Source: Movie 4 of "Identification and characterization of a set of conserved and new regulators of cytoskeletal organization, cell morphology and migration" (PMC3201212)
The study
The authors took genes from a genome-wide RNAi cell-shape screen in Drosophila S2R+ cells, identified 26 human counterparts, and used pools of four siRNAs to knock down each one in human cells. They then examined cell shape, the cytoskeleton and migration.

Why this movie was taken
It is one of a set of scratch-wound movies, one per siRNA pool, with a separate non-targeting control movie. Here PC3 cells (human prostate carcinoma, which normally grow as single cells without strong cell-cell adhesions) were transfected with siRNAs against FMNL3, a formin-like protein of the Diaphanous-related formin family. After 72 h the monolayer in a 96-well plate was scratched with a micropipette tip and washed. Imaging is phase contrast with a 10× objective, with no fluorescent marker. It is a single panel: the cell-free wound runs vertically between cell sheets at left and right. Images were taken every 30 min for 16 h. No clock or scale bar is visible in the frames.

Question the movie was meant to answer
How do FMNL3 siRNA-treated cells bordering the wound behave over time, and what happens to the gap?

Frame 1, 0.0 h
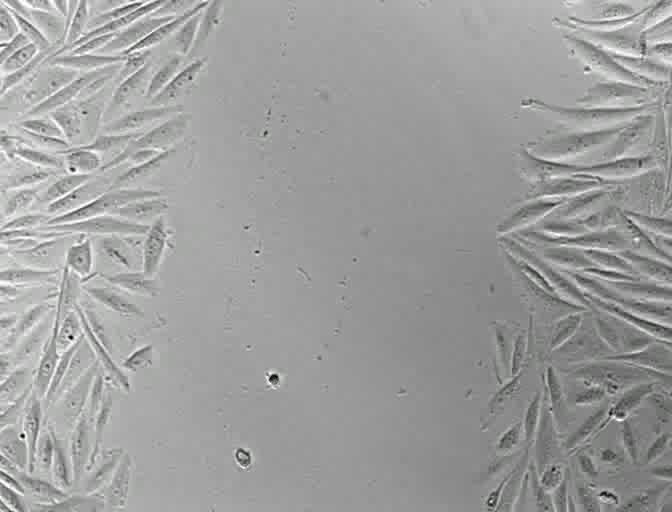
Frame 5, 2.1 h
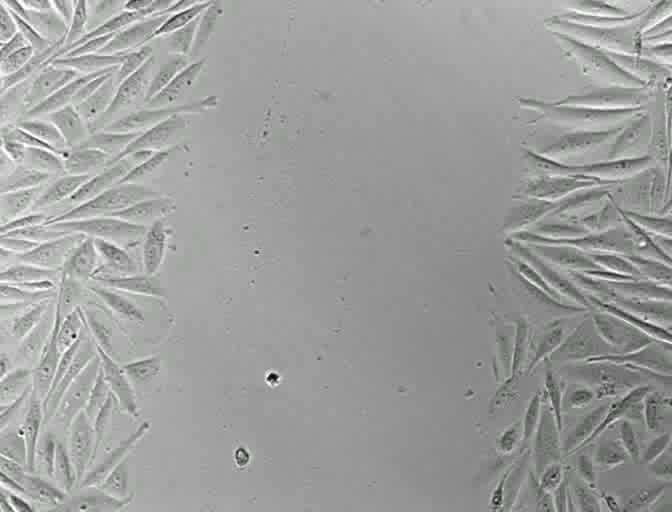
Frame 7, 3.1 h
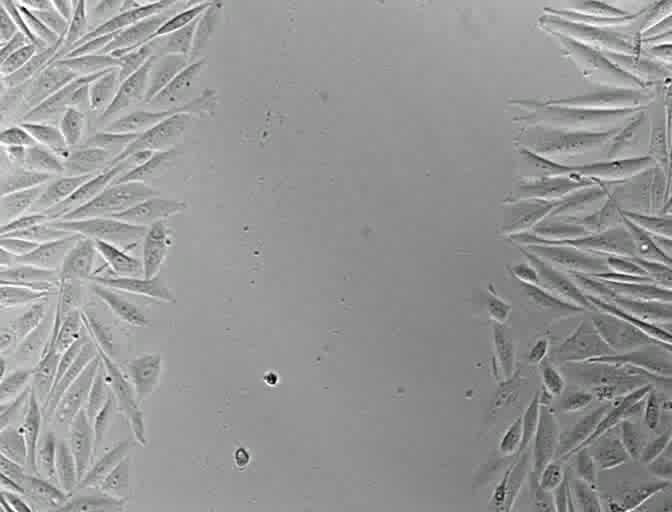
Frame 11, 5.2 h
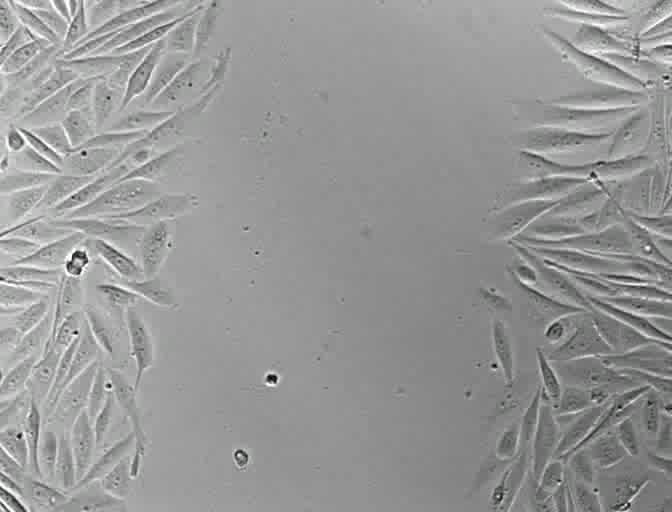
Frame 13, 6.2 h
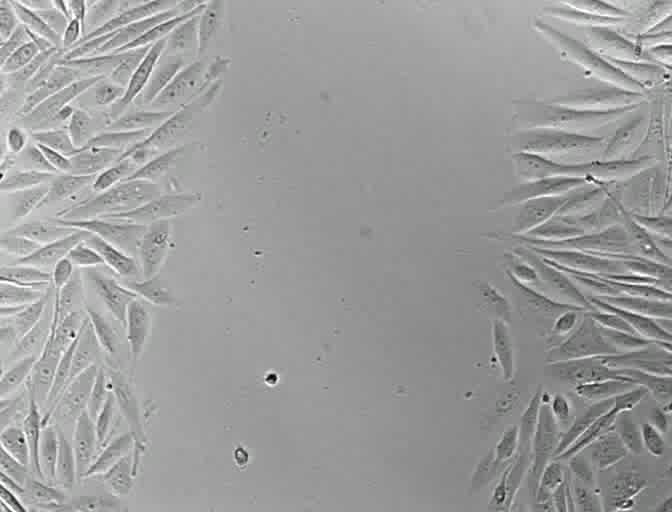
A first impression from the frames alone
Closure appears to accelerate: a long lag rather than uniformly slow migration. Seen: margins are nearly static for the first third, while separate cells and body-following advances come mostly after 9 h. The area estimates in my notes (about 96% at 6.2 h, 91% at 10.3 h, 86% at 13.4 h, 81% at 16.0 h) imply that the loss rate rises in each interval, ending roughly two to three times the initial rate. My summary called this slow. Inference: the treated cells may have delayed polarisation, recovery from the scratch, recovering protein, or a need for loosening at the margin before pioneers can leave. Part of the late gain comes from a cell that may have entered from outside the field.

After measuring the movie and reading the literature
Wound closing speeds up mildly, without proven lag
In this one FMNL3-knockdown wound, closure is slow from the start and a little under twice as fast in the second half, but the control wound sped up by a similar factor and much of the bend depends on one corner, so a delay caused by the knockdown is not shown.

The tests that would settle this, replicate FMNL3 wounds, protein measurement and tracked single-cell departures, cannot be run: there is one FMNL3 movie. What follows describes one wound per treatment.

The first reader saw a long lag followed by two- to threefold acceleration. I segmented the gap in all 32 frames, and in five sister movies. The by-eye areas were good. The loss rate does not rise in every interval (0.79, 0.93, 2.22, 1.10 %/h). Between halves, closure goes from 0.43 to 0.78 % of field per hour, 1.8-fold; four of four thresholds agree in direction, and a straight line with matching noise does not give that value. So the curve bends in this field. Across the margin it is uneven: six of eight strips are faster later, and resampled strips give 0.96-3.7.

One measurement favours the reader. The median edge position steepens about threefold near 5 h, earlier than the separate cells of frames 19-25, so those cells cannot explain everything. Yet resampling leaves that change uncertain, and without the lower right it shrinks to 2.9 versus 4.0 px/h, ratio 1.25. The reader's own refuting test therefore weakens the rise without abolishing it. Seven of eight strips already close in the first half, which does not fit a standstill.

The controls do not settle the cause. The non-targeting control also speeds up, 1.5- to 1.7-fold, but its range includes no change. FMNL3 cannot be distinguished from control, ARC, FAM40A or ZRANB1 in this ratio; it does differ from FNBP3, which slows. Only one of five other movies repeats the pattern.

My reading, at about 60%, is slow closure from the start with modest, local, uneven late gain. General recovery after scratching is the main rival. Delayed polarisation, loosening and recovering protein are untested. Whether the separate cells left this margin or entered from below is unresolved.

The paper plots this time course in Fig. 2. Its endpoints lie close to mine for four of six treatments and less so for ARC and ZRANB1. Hand-read, its FMNL3 curve steepens only about 1.2-fold. The authors fit a single line and report strong inhibition with little detachment. Isolated FMNL3-depleted cells are also slow without any wound. The nearest outside result, FMNL3 knockdown slowing CNE2 wound closure, has endpoints only; delay terms have been tried in scratch models generally. What remains new is a small, unreplicated change of rate.

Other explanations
(1) General recovery or polarisation after scratching, about 22%. For: control also steepens. Against: 4 of 5 other movies do not; the control wound is oblique and drifts up to 11 px, and its range includes 1.
(2) FMNL3-specific delay (slow polarisation, or loosening before pioneers leave), about 12%. For: threefold median bend at 5 h; contrast with FNBP3, which shares the elongated phenotype. Against: n = 1; median bend range includes 0; area ratio not distinguishable from control, ARC, FAM40A or ZRANB1; 7 of 8 strips close early; published FMNL3 curve nearly straight.
(3) Protein recovery at 72-88 h, about 4%: not measured; no direct evidence either way.
(4) Segmentation artefact, about 2%: 4 of 4 thresholds and two margin measures agree on sign.

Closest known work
Nearest: PMC3201212 (source, opened): plots FMNL3 wound closure over time and fits one slope. Left as new: only that this wound's rate is about 1.8x higher in the second half, not distinguishable from control.
PMC5309845 (opened, passages): FMNL3 siRNA reduces CNE2 migration in wound and transwell assays; wound imaged at 0 and 48 h only, so kinetics differ. It cites weaker wound healing in prostate carcinoma cells after FMNL3 inhibition.
PMC4506581 (opened, passages): PC-3 scratch closure every 2 h for 46 h, diffusion plus logistic growth; same cells and area measure, no knockdown; no lag claim in the passages read.
PMC12578354 (opened, passages): scratch models; delay terms used in earlier work, but its own delay models performed like non-delay ones. It cites Lagergren 2020 (PMC7732115), which I could not open.
PMC10514857 (opened, passages): nothing useful on lag. PMC5364437 (abstract opening only): FMNL2/3 contribute to lamellipodium protrusion velocity in melanoma cells. No paper found reports an FMNL3-specific lag.

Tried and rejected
My earlier wording that the control was decisive: withdrawn, because its own strip range includes 1 and the comparison is wide. My earlier account that late single departures set the rise: narrowed, because the median margin bends at 5 h. Drift, repeated frames, focus: not the cause. First segmentation counted debris as cells, distorting early ARC; holes filled and stricter threshold tried. Break time is not well defined: 5.0-11 h depending on measure. Frame-difference activity in the sheet rises slightly (10.0, 11.3, 11.6), about as in ARC (11.3, 12.4, 12.4). Checks returned nothing and were rerun faster. Searches for lag kinetics mostly returned unrelated papers.

